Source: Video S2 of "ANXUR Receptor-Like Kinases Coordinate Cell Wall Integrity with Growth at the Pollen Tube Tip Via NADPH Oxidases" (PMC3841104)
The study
Pollen tubes are tip-growing cells. The authors change the level of the receptor-like kinases ANX1 and ANX2, which sit in the plasma membrane at the tube tip, and test what this does to pollen tubes grown in vitro.

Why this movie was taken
To compare membrane uptake and trafficking in two lines. Top: ANX1-YFP in the anx1 anx2 double mutant (called the complemented line). Bottom: ANX1-YFP in wild type (called the over-expressing line). Tubes were treated for 5 min with 2 µM FM4-64, then washed with dye-free medium and imaged by confocal microscopy. Red is FM4-64, a lipophilic dye that quickly labels the plasma membrane and is taken inside by endocytosis; the YFP signal is not shown. Tube tips point right. One frame every 0.56 s, for about 62 s; the clock is printed in the frames. Scale bar 5 µm.

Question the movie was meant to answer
How is the dye distributed between the plasma membrane and the cytoplasm near the tip, how do the tubes behave over time, and do the two lines differ?

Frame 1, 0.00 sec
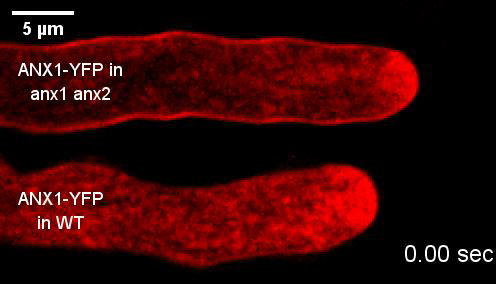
Pollen tubes grow only at the tip. In pollen tubes generally, actin-driven streaming carries secretory vesicles up the flanks to the apex, where they fuse and add membrane and wall material. Fusion delivers more membrane than extension needs, so endocytosis retrieves the surplus, and a cone of exocytic and endocytic vesicles fills the apex. ANX1 and ANX2 sit in the tip plasma membrane and probably sense the wall and adjust this delivery. The experiment asks whether extra ANX1, on top of the native receptors, shifts the balance of membrane traffic and growth.

FM4-64 has already been internalized in both tubes during the pulse and wash, since both have a densely labelled apex that fits dye-loaded vesicles packed in the apical zone. In the complemented tube, the plasma membrane still stands out as a sharp line along the shank, against dimmer, mottled cytoplasm. In the over-expressing tube, the shank membrane barely stands out, because the cytoplasm is strongly labelled far behind the apex. That suggests more dye has moved from surface to endomembranes, through faster endocytosis, slower recycling, or both; a different focal plane or dye loading could also contribute. Both flanks undulate, perhaps a record of earlier uneven growth, but one frame cannot show whether either tube is extending now.

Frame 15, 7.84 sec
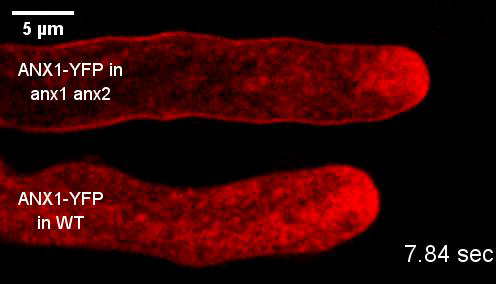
The complemented tube is growing: its apex advances about 0.9 µm in 7.8 s (roughly 6-7 µm/min) while the undulations of its shank stay in place, so new surface is being added only at the tip. The over-expressing tube gains only about 0.1 µm (near 1 µm/min), so it is extending several times more slowly.

In the complemented tube, the dye-loaded membrane pool changes from a compact apical cap to one with a ragged tongue reaching back along the core, mostly after about 5 s. This fits vesicles leaving the apex in the central rearward arm of the reverse-fountain flow, though single vesicles cannot be followed.

The over-expressing tube exports membrane as well: its dye-rich pool stretches back along one flank from about 1 to 5 s, then disperses. Further back, its endomembranes stream toward the tip along the opposite flank at about 0.9 µm/s and return through the core and the exporting flank at about 1.3 µm/s, a one-sided loop in this optical plane that probably runs on actin and myosin. Transport is therefore brisk despite the scant extension; whether the heavy internal label has anything to do with the slow growth is untested here.

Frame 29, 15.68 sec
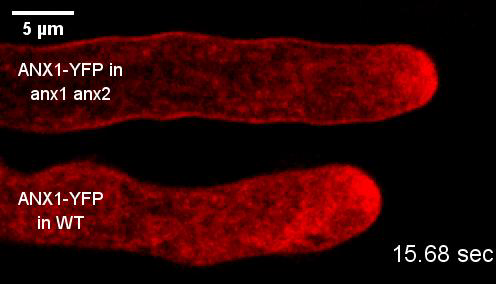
Both tubes clear dye-loaded membrane backward from the apex, but only the complemented tube combines this traffic with substantial growth. Its tip advances another 0.7 µm or so (about 5 µm/min). The tongue behind its apex breaks into patches and streaks that fade into the shank cytoplasm by about 13-15 s, leaving a short, dense cap. This fits rearward flow carrying off a batch of endomembranes while the apical vesicle pool persists; movement out of the focal plane could add to the fading.

In the over-expressing tube, a dye-rich mass gathers just behind the apex, then travels back along the same flank as before, from about 3 µm behind the tip at 10.6 s to 7 µm at 14 s, or roughly 1 µm/s. That speed suggests actin-based streaming. Along the opposite flank endomembranes still move toward the tip at a similar speed, so this batch is riding the return arm of the loop. The tip gains about 0.2 µm, gradually, so slow extension continues. Transport clearly persists, so slow growth probably reflects what happens at the tip surface, not arrested motility.

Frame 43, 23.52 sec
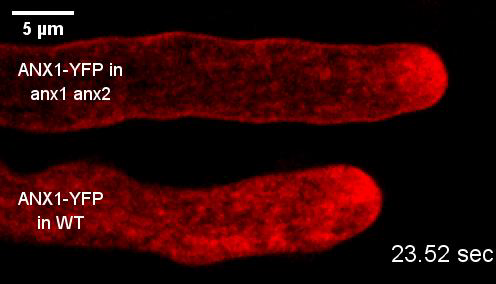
The complemented tube keeps growing steadily while the membrane pool behind its tip shrinks and refills. The apex advances about 0.8 µm (roughly 6 µm/min) without an obvious pause. Meanwhile its dye-loaded cap thins to a crescent by about 19-20 s, deepens into a broad cone by 22-23 s, and sheds a small dye-rich patch from its rear as it does so. This second filling episode suggests that the balance between vesicle arrival, fusion, retrieval and rearward export keeps shifting. The stock of apical vesicles therefore seems to buffer growth rather than set its speed moment by moment, though FM4-64 cannot separate secretory from endocytic vesicles.

In the over-expressing tube, the earlier dye-rich batch fades along the flank about 11 µm behind the tip by 18.5 s, just as a second one leaves the apex by the same route. This batch moves at about 1.5 µm/s, then faster along the shank, and reaches the bulge 10 µm or more behind the tip by 23-24 s. The path fits streaming of endomembranes away from the apex, repeated in separate pulses. The tip gains only about 0.1 µm, slower than before, so its extension is unsteady. Long-range transport without matching growth suggests that the limit lies at the tip itself.

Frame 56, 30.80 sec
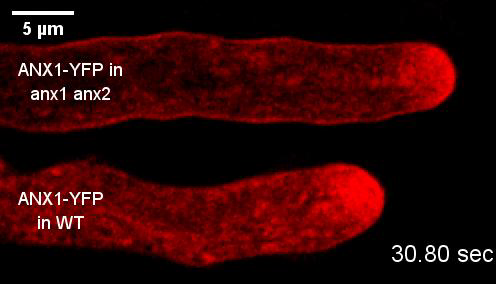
The over-expressing tube refills its apical membrane pool as the batch it exported disperses. The dye-rich endomembranes in its shank bulge spread out by about 25-26 s. Another band then briefly reaches back from the apex toward the same flank, and by 28-31 s the labelled membrane forms a compact, dense apical cap. Behind it the cytoplasm is somewhat dimmer and streaked lengthwise, as expected if organelles move along actin cables. This tube can therefore still concentrate vesicles at its tip, so a simple failure of delivery looks less likely. In other work, over-expressed ANX1 is reported to over-activate exocytosis and pile up wall material at the tip, which inhibits growth (PMC11591785). A wall that yields poorly would fit what we see, though the wall is not imaged here.

Its apex gains about 0.2 µm in 7.3 s, a little over 1 µm/min, so its slow extension has picked up again.

The complemented tube advances about 0.7 µm (nearly 6 µm/min), its shank membrane still distinct, while its vesicle pool shortens near 27 s and deepens again. Growth again continues through these changes in pool size.

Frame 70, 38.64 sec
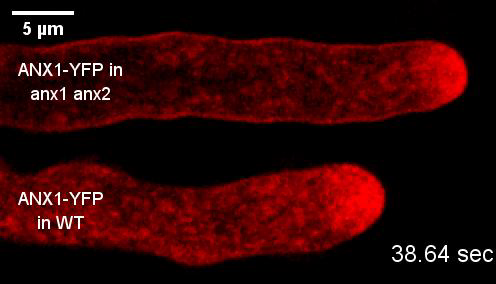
The complemented tube sheds another batch of membrane from the rear of its apical pool while its tip keeps growing. A dye-rich lobe forms at the base of the vesicle cone by about 36 s. It separates into a small cluster of patches by 37.5 s, shifting back at roughly 0.6 µm/s, then largely disperses by 38.6 s and leaves a dense crescent at the apex. This fits vesicles, and perhaps larger endosomes, entering the rearward core flow, though some may simply leave the focal plane. Along one half of the shank, endomembranes meanwhile stream toward the tip at about 1 µm/s, probably the delivery arm of the fountain. The apex advances about 0.9 µm (7 µm/min), so export does not visibly interrupt growth.

The over-expressing tube also sends a dye-rich band back along the same flank as before, at about 32-35 s, then restores a compact cap above evenly mottled cytoplasm. Its tip gains less than 0.1 µm and comes close to pausing, even though its apex holds a dense membrane pool. A full vesicle stock is evidently not enough for extension here; membrane may cycle through the tip without net surface gain, or the wall may resist stretching.

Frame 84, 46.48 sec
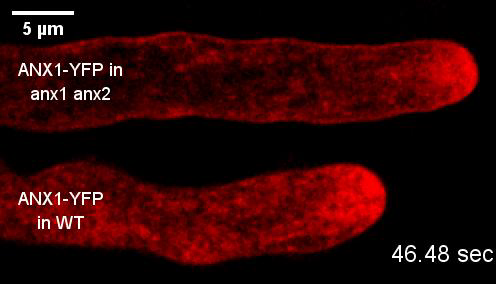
Both tubes export another batch of membrane from the apex, but again only the complemented tube also adds much surface. In that tube, the dye-loaded vesicle pool extends into a cone pointing back along the core by about 42.6 s. A dense patch sits at its rear edge about a second later, then the cone frays into a fainter tongue and mostly fades, leaving a short cap. This is the central rearward path again, about 7 s after the previous batch, and the tip still advances about 0.9 µm (6-7 µm/min).

The over-expressing tube sends its dye-rich band along the same flank as before. It leaves the apex near 41.4 s as a narrow streak and reaches the shank bulge by about 45 s, roughly 3 µm/s if it is one moving batch, within the range expected of actin-myosin streaming. Endomembranes on the opposite flank still move toward the tip at about 0.6 µm/s. The repeated route suggests a persistently lopsided streaming pattern rather than chance drift; an off-centre actin array, the bent shank or a tilted optical section could each produce it. The tip gains only about 0.1 µm, so vigorous transport still yields little extension, and the limit probably lies at the apical surface.

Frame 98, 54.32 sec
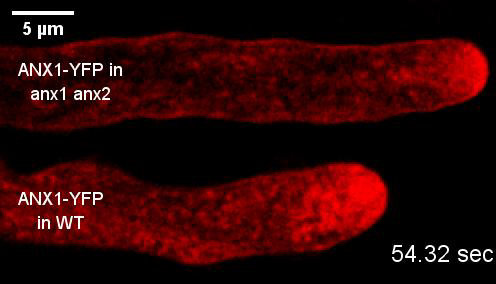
The complemented tube exports two batches of membrane in quick succession while growing at its usual pace. Its apical vesicle pool draws out into a central tongue by about 49 s. A patch separates from it at 50.4 s and disperses within about a second. A second tongue forms by 53 s and breaks into patches behind a dense cap. The gap of about 4 s, against 6-7 s before, suggests recurrent but not clock-like export. The tip advances about 0.8 µm (6 µm/min), again without a visible pause.

The over-expressing tube instead enlarges its apical membrane pool. The dense zone deepens to roughly 6 µm by 53 s, then its rear frays into coarse patches that reach about 8 µm back by 54 s, mainly toward the flank used before, probably the start of another export. Its tip gains about 0.1 µm. Summed over the movie so far, it has extended about 0.8 µm, against 5.6 µm in the complemented tube. A large vesicle stock with so little growth again argues against scarce delivery and fits poor wall yielding or little net gain of membrane, though slow rearward clearance could also enlarge the pool.

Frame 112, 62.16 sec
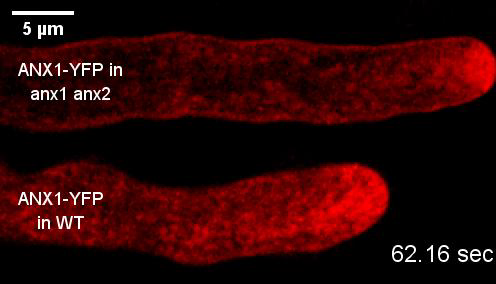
The over-expressing tube now clears the enlarged membrane pool it had built up, so a lasting block in rearward transport looks unlikely. Its dense zone draws together just behind the apex by about 57 s. It then stretches along the usual flank at 1 µm/s or more, and lengthwise streaks reach toward the shank bulge by 61 s, leaving a tapered wedge. The tipward stream on the opposite flank is no longer clear. The tip gains about 0.1 µm.

The complemented tube exports through its core instead: a tongue extends by about 58 s, roughly 5 s after the last one, and fades to a short cap. Its apex advances about 0.5 µm before reaching the edge of the field near 58.5 s, still about 6 µm/min.

Over the movie it grows more than 6 µm against about 0.9 µm. Its shank membrane line has faded by about a third but still stands out from the cytoplasm; bleaching, focus or further uptake could explain the fading. The over-expressing tube shows no such line at any time. Extra ANX1 may favour internal membrane and a wall that expands poorly, but one tube per line and an unmeasured wall leave that unproven.

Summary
Pollen tubes extend by fusing secretory vesicles with the apical membrane and retrieving the surplus by endocytosis. The complemented tube grew throughout, its apex advancing just over 6 µm before leaving the field near 58.5 s (about 6 µm/min), while its shank undulations stayed in place. Its apical pool of FM4-64-labelled membrane repeatedly lengthened into a central tongue, broke up and shortened (for example at 5-15, 21-23, 35-38, 43-46, 49-54 and 58-62 s), and growth did not visibly pause. This fits the central rearward arm of reverse-fountain streaming.

The over-expressing tube gained only about 0.9 µm (0.8 µm/min, unsteadily, nearly pausing at 31-39 s), although its endomembranes kept moving. Dye-rich batches travelled back along one flank (about 1-5, 11-18, 18-25, 32-35, 41-45 and 57-62 s) at roughly 1-3 µm/s, material moved tipward along the opposite flank for most of the movie, and the apical pool refilled between batches, as at 28-31 s. Transport therefore persisted with little extension. The limit probably lies at the tip surface, which the movie does not measure. In other work, ANX1 over-expression is reported to over-activate exocytosis and accumulate wall material at the tip (PMC11591785), so poor wall yielding fits better than scarce delivery. A companion movie of this study agrees: in an arrested over-expressing tube, the apical membrane folds inward.

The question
The movie answers partly. At 0 s, the complemented tube has a plasma-membrane line about 1.5-2 times as strong as its cytoplasm, and a dye-rich apex. The over-expressing tube has heavily labelled cytoplasm and no line above it. The contrast persists to 62.16 s, though the complemented line fades by about a third; bleaching, focus or further uptake could explain this.

The growth difference is clear between 0 and 62.16 s, and in the study's FRAP movie two over-expressing tubes also lengthen less (about 1.3 and 2.5 µm, against more than 6 µm in two complemented tubes, in 136 s). The distribution suggests more internalized dye with extra ANX1, but uptake happened before filming, so endocytosis, recycling and loading cannot be separated. A wild-type tube in another FM4-64 movie of the study grows about 7 µm/min with a strongly labelled interior and only a modest membrane line, so internal label alone does not mark slow growth. One dye-loaded tube per line cannot establish a genotype effect.

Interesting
1. The over-expressing tube circulates its endomembranes in a one-sided loop, tipward along one flank and back through the core and the other flank, whereas the complemented tube exports through its core near the tip. The complemented tube's tipward stream, seen from about 26 s, also runs along only one half of its shank, so a bent shank or an off-centre focal plane might impose the asymmetry. Extra ANX1 might instead disturb actin organization. I am confident of the pattern, not its cause. Image Lifeact in three dimensions in many tubes of both lines.

2. The complemented tube exports membrane in batches, mostly some 4-8 s apart, during uninterrupted growth, and the depth of its apical pool does not track its growth speed. Its vesicle stock may buffer growth against uneven traffic. I am moderately sure, since focus changes can mimic batches. Kymographs with separate secretory and endosomal markers, alongside tip position, would test this.

3. The complemented tube's growth axis turns by roughly 10° over the minute, as its apex shifts sideways while the older shank stays put. Slightly uneven exocytosis or wall yielding across the apex could steer it. The turn is clear, but stage or medium effects are possible for the cause. Map active ROP, exocytosis and pectin across the apex during turning.

